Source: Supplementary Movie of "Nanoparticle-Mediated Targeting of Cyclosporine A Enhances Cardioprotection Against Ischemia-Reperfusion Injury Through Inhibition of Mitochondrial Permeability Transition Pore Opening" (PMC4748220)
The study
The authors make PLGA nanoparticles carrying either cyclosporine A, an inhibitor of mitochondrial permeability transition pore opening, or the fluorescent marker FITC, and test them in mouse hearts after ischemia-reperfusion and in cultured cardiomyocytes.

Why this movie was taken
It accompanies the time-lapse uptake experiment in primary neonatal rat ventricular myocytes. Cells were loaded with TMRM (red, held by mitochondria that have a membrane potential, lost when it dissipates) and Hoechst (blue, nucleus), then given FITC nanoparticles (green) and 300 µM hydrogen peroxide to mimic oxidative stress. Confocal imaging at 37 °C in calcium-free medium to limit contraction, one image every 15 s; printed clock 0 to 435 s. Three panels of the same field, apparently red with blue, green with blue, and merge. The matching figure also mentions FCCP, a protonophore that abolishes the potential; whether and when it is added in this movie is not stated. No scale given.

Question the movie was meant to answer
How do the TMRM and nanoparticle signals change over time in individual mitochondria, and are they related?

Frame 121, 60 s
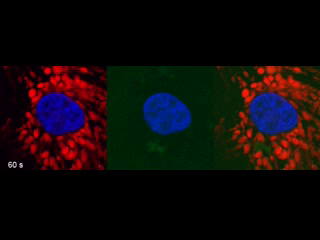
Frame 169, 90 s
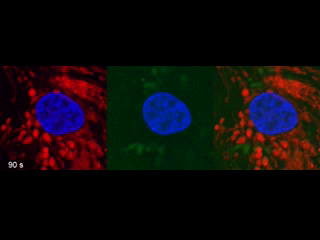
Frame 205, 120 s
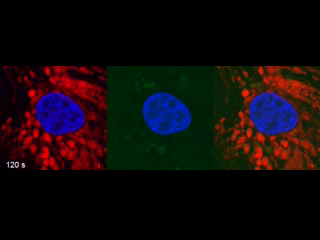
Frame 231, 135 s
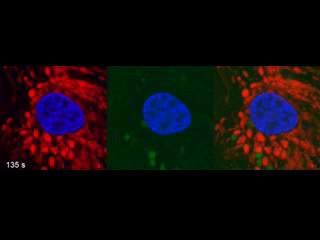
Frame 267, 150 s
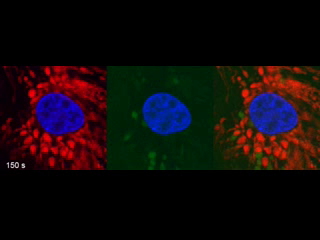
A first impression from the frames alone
The nanoparticle-channel signal switches on and off in mirror image to TMRM in single mitochondria. Seen: FITC-channel bodies appear in the shape of a mitochondrion as it loses TMRM and fade when TMRM returns. At 165 s close neighbours change in opposite directions. Known: TMRM can absorb FITC emission, and flavoproteins fluoresce more in this band when oxidised. Inference: a signal that reverses with each recharge is hard to explain as lasting particle uptake. This part probably reports redox state or optical unmasking, so it bears directly on how FITC uptake into depolarised mitochondria can be read.

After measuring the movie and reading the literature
Green signal flips as mitochondria lose charge
In one peroxide-stressed heart muscle cell, mitochondria that briefly lose their charge light up in the nanoparticle colour channel within the same 15-second image and mostly go dark again on recharging; the source paper already plots this as particles arriving and detaching, and this movie cannot settle whether it is instead a change in light emission or a small dye.

The deciding experiments cannot be run here: peroxide without particles, particles without TMRM, a far-red covalent particle label. The cause of the green flashes is untested, and all counts come from one cell.

What is seen is solid. Peroxide makes single mitochondria lose and regain charge before a final decline. In the same 15 s image in which a mitochondrion loses TMRM it turns green. Step changes in the two channels correlate at -0.64 with no lag, and the relation vanishes when panels are shifted in time or space. All 9 distinct sites of deep loss turned green, and 8 of 9 lost at least 70% of it on recharging. The mirror is not perfect: 5 of 19 green sites kept more than 0.6 of their TMRM.

It is also already published. Fig. 6B plots the mirror for two mitochondria of this cell, and the text says recharge "separated the FITC-NP from the mitochondrion". Only the reading is open.

Some evidence sits badly with particle traffic: immediate onset and loss, little change around the site, and, at three sites compared at equal TMRM, no more green later than at the flash. In the final decline green leads: in 28 of 31 blocks it was half up before TMRM was half down. That is awkward both for entry caused by charge loss and for simple unmasking of a fixed FITC pool, which also fails because green at similar TMRM grows with time. Oxidation of flavoprotein ahead of charge loss would fit. Published heart cells show matrix oxidation mirroring TMRM, astrocytes show matrix alkalinisation, and labels can leave particles.

Other evidence goes the other way. Flashes at 60-90 s had 0.50-0.96 of their site's final green (5 sites); those at 135-165 s had 1.16-1.35 (4 sites). So green material may build up early, as FITC uptake would predict. After FCCP green spreads over the nucleus beyond what blur gives; flavin does not explain that, though the frame is dim and blurred. Particle-borne but not free FITC accumulates in mitochondrial fractions, and cyclosporine lowers it.

I put a change of emission or a small dye at 0.65 and particles docking and leaving at 0.25; flavin and unmasking of a growing FITC pool cannot be separated. The reader's observation is right, its doubt about lasting uptake reasonable, its mechanism unproven. The supplement was not available.

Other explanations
1. Particles delivered and detached (authors), about 0.25. For: FITC-NP but not free FITC raises mitochondrial FITC under peroxide, CsA lowers it (Fig. 5C); same in heart fractions 5 min after reperfusion (Fig. 1C); flash size rose between 60-90 and 135-165 s. Against: simultaneous and 8 of 9 mostly reversible, ring little changed; green leads TMRM loss in 28 of 31 late blocks, awkward for entry caused by depolarisation. Reversible docking of sub-resolution particles is not excluded.
2. Unmasking of a FIXED FITC pool by TMRM loss: disfavoured. Green at 0.5-0.8 of starting TMRM rises +2.5 (60 s) to +22 (255 s), and at above 0.8 from +1.3 to +13.8 (300 s), and green leads late. Caveat: these bins hold changing sets of pixels, and 200 nM TMRM may self-quench, so red need not track potential linearly. With a growing pool it survives (0.25).
3. Flavin oxidation (0.3). For: reversible, green ahead of charge loss. Against: flash growth, FCCP frame.
4. Small dye or matrix pH (0.1). For: alkaline transients accompany depolarisation (PMC3228761), labels leach (PMC3188558), nuclear green after FCCP. Against: free FITC did not raise the mitochondrial end-point signal (Fig. 5C).
5. Bleed-through or codec crosstalk: rejected (wrong sign, separate panels, published intensity traces agree).
6. Focus or motion: rejected for single flashes; possible at 90 and 435 s. Remaining 0.1: mixtures or other causes.

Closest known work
Nearest: PMC4748220 (source, opened): same observation, plotted and read as particle delivery and detachment. Left as new: only a doubt about that reading, plus measurements on 9 sites and the late lead of green over TMRM loss, in one cell.
PMC9852550 (opened in passages): neonatal rat myocytes, reperfusion; matrix glutathione oxidation mirrors TMRM loss and recovery. Same cell type; genetic sensor, no particles.
PMC2813265 (opened in passages): heart cells; TMRM with CM-DCF, oscillating potential, superoxide, NADH. No particles.
PMC3228761 (opened in passages): astrocytes; green mitoSypHer alkaline transients coincide with TMRE loss. No FITC.
PMC8278022 (opened, methods passages): transient depolarisation and BCECF pH.
PMC3981180 (abstract only): alkaline flashes with potential drops.
PMC3188558, PMC8399891 (opened in passages): dye leaving particles mimics uptake; no mitochondrial flicker.
PMC3587568 (opened in passages): FCCP releases and unquenches TMRM.
I found no paper re-examining this movie or testing FITC-TMRM interference in it.

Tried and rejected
Lag search: only lag 0. Panel-shift and circular-shift nulls: relation disappears. Deep TMRM loss without green: 0 of 9 sites. Green without deep TMRM loss: 5 of 19 sites, against a strict mirror. Constant flash ceiling: failed, early flashes are smaller than later ones; I withdraw the claim that the ceiling is set from the start. Green as a fixed function of TMRM: failed. Departing signal in a ring: a few levels only. Blur as the cause of FCCP nuclear green: insufficient alone. Searches for FITC/TMRM energy transfer in mitochondria and flavin with TMRM gave no direct test.

